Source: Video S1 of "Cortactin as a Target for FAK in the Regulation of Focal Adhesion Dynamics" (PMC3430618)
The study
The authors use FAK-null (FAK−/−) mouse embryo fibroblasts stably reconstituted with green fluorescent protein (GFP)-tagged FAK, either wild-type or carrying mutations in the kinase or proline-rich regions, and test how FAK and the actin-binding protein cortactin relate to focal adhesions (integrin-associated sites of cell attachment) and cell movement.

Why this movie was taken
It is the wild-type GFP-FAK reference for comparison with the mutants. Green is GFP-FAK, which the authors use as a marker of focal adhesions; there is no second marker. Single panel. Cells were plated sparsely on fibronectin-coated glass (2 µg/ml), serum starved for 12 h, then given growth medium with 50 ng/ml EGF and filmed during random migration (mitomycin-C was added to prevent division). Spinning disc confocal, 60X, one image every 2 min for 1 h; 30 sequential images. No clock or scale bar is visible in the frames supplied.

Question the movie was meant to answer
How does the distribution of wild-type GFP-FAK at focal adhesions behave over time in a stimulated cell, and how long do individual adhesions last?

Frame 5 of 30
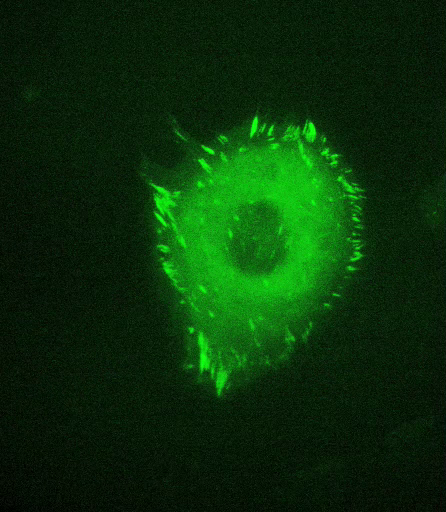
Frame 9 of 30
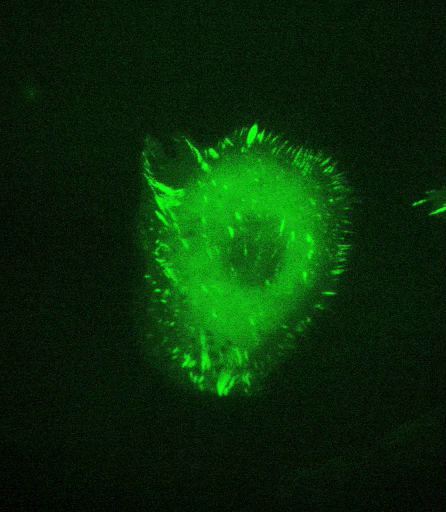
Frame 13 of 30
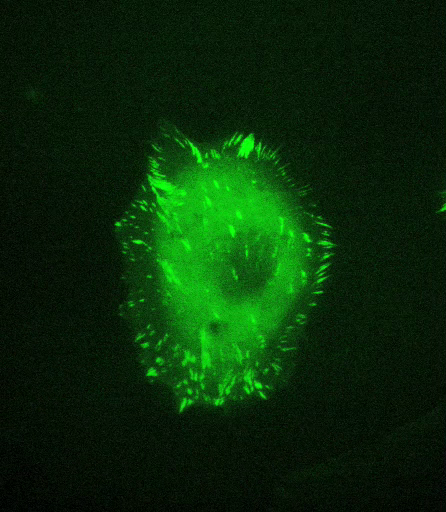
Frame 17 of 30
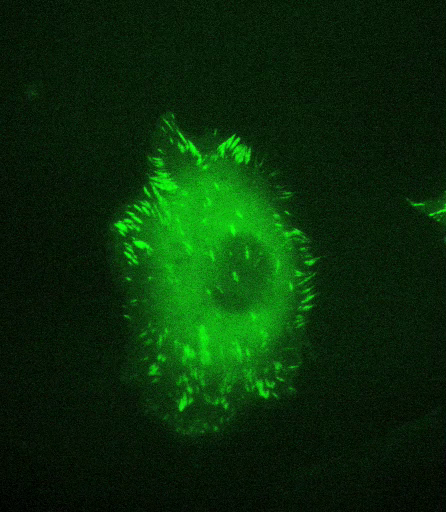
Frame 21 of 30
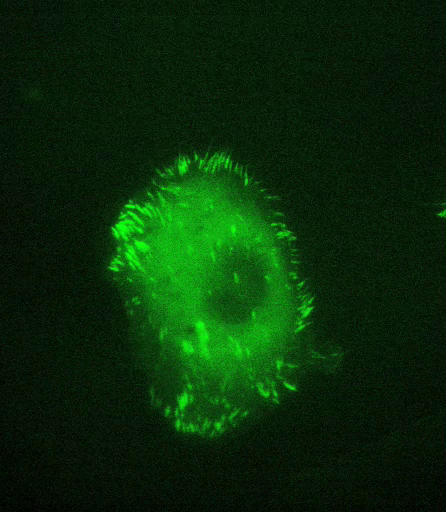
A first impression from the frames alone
Large plaques born near the lower corner creep inward, end as a close pair near the nucleus, and keep their FAK. Frames show plaques traceable to early adhesions at the lower corner that stay large and bright, drift slowly toward the cell centre, and lie close together beside the lower-left nuclear rim at the end. The nucleus also moves toward them, so part of the approach is nuclear movement. Established: adhesions that move centripetally can become fibrillar, with changed composition. Inference: FAK retention suggests sliding focal adhesions, or a hybrid state, under sustained traction. These are the largest and among the longest-lived adhesions in the cell, so an average lifetime would hide them.

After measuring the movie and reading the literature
Two large adhesions slide inward under one cell
In one crawling mouse fibroblast, two bright attachment sites move inward across the glass, by about 16–29 pixels (roughly 2–6 micrometres) over 50–60 minutes, staying a constant distance apart; one gains the protein FAK, the other ends with about a third of its starting signal, and the nucleus moves toward them and accounts for most of the apparent approach.

Fibroblasts hold the glass through focal adhesions that mostly stay put while the cell moves over them. The first reader saw two large plaques creep inward from the lower corner, end as a close pair beside the nucleus and keep their FAK. What caused any movement could not be tested: there is no actin, force, integrin or fibronectin signal in this movie.

The movement itself is there in 2 of 2 plaques of one cell. The long plaque links through all 30 frames, the round one from frame 6. After allowing for about 7 pixels of sideways drift, judged from one speck of debris, their centres shift about 29 and 26 pixels. For the long plaque this overstates travel: its outer edge moves 29 pixels and its inner edge 16, so part of the shift is loss of the outer end. It is still until about frame 12, and its linking is weakest just then. Kymographs show no gap, and an adhesion under the nucleus moves the opposite way, which camera drift cannot do.

Several parts of the story fail. The long plaque exists at frame 1. The brightest early plaque at the corner fades and is not an ancestor. The pair does not converge; spacing stays 18–20 pixels. They are not the largest adhesions. The nucleus supplies about three quarters of the approach. The long plaque ends with about 35% of its starting FAK signal; only the round one gains, by growing in area.

The likeliest account is sliding within a regional inward movement: 13 of 16 linked objects in that lobe go inward, and the median of 22 point tracks is 0.64 pixel per frame. The two plaques are nevertheless the fastest of those 16, so they may not be purely passengers. Inner regrowth with outer loss remains a serious rival for the long plaque. Fibrillar conversion and a dragged fibronectin coat are not excluded.

None of five other movies showed a similar pair by eye. Weak inward bias is present in all five, and two contain faster single tracks, unverified.

The paper shows this cell to 30 min in Fig 2B and a 15 min mean lifetime in Fig 2C, without describing sliding. Figs 4 and 8 do not plot it either. Figs 1 and 9, related by legend, were not viewed. Long-lived, merging, sliding adhesions are measured in PMC8610420, which cites them as known in cultured cells. What is left is one small example with FAK in an extending lobe, and a reminder that a mean lifetime hides adhesions lasting 50 minutes or more.

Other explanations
1. Camera drift: about 3%. Plaques go up while a sub-nuclear adhesion goes down and debris y is constant. One landmark only.
2. Replacement or inner regrowth with outer loss (treadmilling): about 20% as the main process for A, under 5% for B. For: A's overlap of about 0.5 at frames 8–12, outer edge moving almost twice as far as the inner, inner end brightening after frame 17. Against: both edges move; band unbroken. Exchange faster than 2 min not testable.
3. Conversion to fibrillar adhesions: about 10%. For: inner, long-lived, fibronectin coat, A loses FAK. Against: broad compact plaques, B gains FAK. No marker; GFP-FAK is not phospho-FAK.
4. Fibronectin coat peeled and dragged with adhesions: 10–20%, compatible with the main explanation, not testable here.
5. Nuclear movement alone: rejected for the displacement, but it makes most of the approach.
Percentages for 3 and 4 overlap with the main explanation.

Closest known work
Nearest opened: PMC8610420. Drosophila follicle cells have adhesions that slide along the substrate, mean life 34 min versus 13 min for stationary ones, 74% merging with others; its Discussion calls them strikingly similar to those of individual migrating cells in culture (citing Smilenov 1999, Ballestrem 2001, Laukaitis 2001, Digman 2008, Rid 2005). Same: long-lived sliding, fusion. Differs: rear edge, epithelium, paxillin. Left as new here: only two examples in one fibroblast, seen with FAK, in a lobe whose edge is extending.
PMC11217342 (opened in part): contractility bursts cause centripetal sliding, then rapid disassembly; induced by light. Here both plaques persist, though A loses signal.
PMC7328166 (opened in part): active alpha5beta1 translocates out of focal adhesions; sites with it have limited phospho-FAK. Differs: composition changes, integrin moves out.
PMC3312244 (opened in part): actin review; nothing returned on sliding.
PMC5694213, PMC7463699 (search openings only): FAK and central adhesions, FAK and the rear; no tracking seen. The 1999–2008 primary papers on sliding were not opened.

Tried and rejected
Camera drift, duplicated frames and saturation as causes (no near-duplicate frames in S1; 36–268 saturated pixels per frame up to frame 25, so A's early signal may be underestimated and its loss larger). Title claim that both plaques keep their FAK: dropped, true for B only. Plaques special by size: not supported, but n=16 and they are the fastest two. First back-track of B crashed, redone in checks. Nuclear segmentation failed at frames 20 and 30; unused. Peak tracking of A jumps between its two lobes at frames 12–13, so edges and whole-object overlap were used. Cross-condition speeds not interpreted. Stationarity of the V-shaped adhesion in S5 is by eye only.

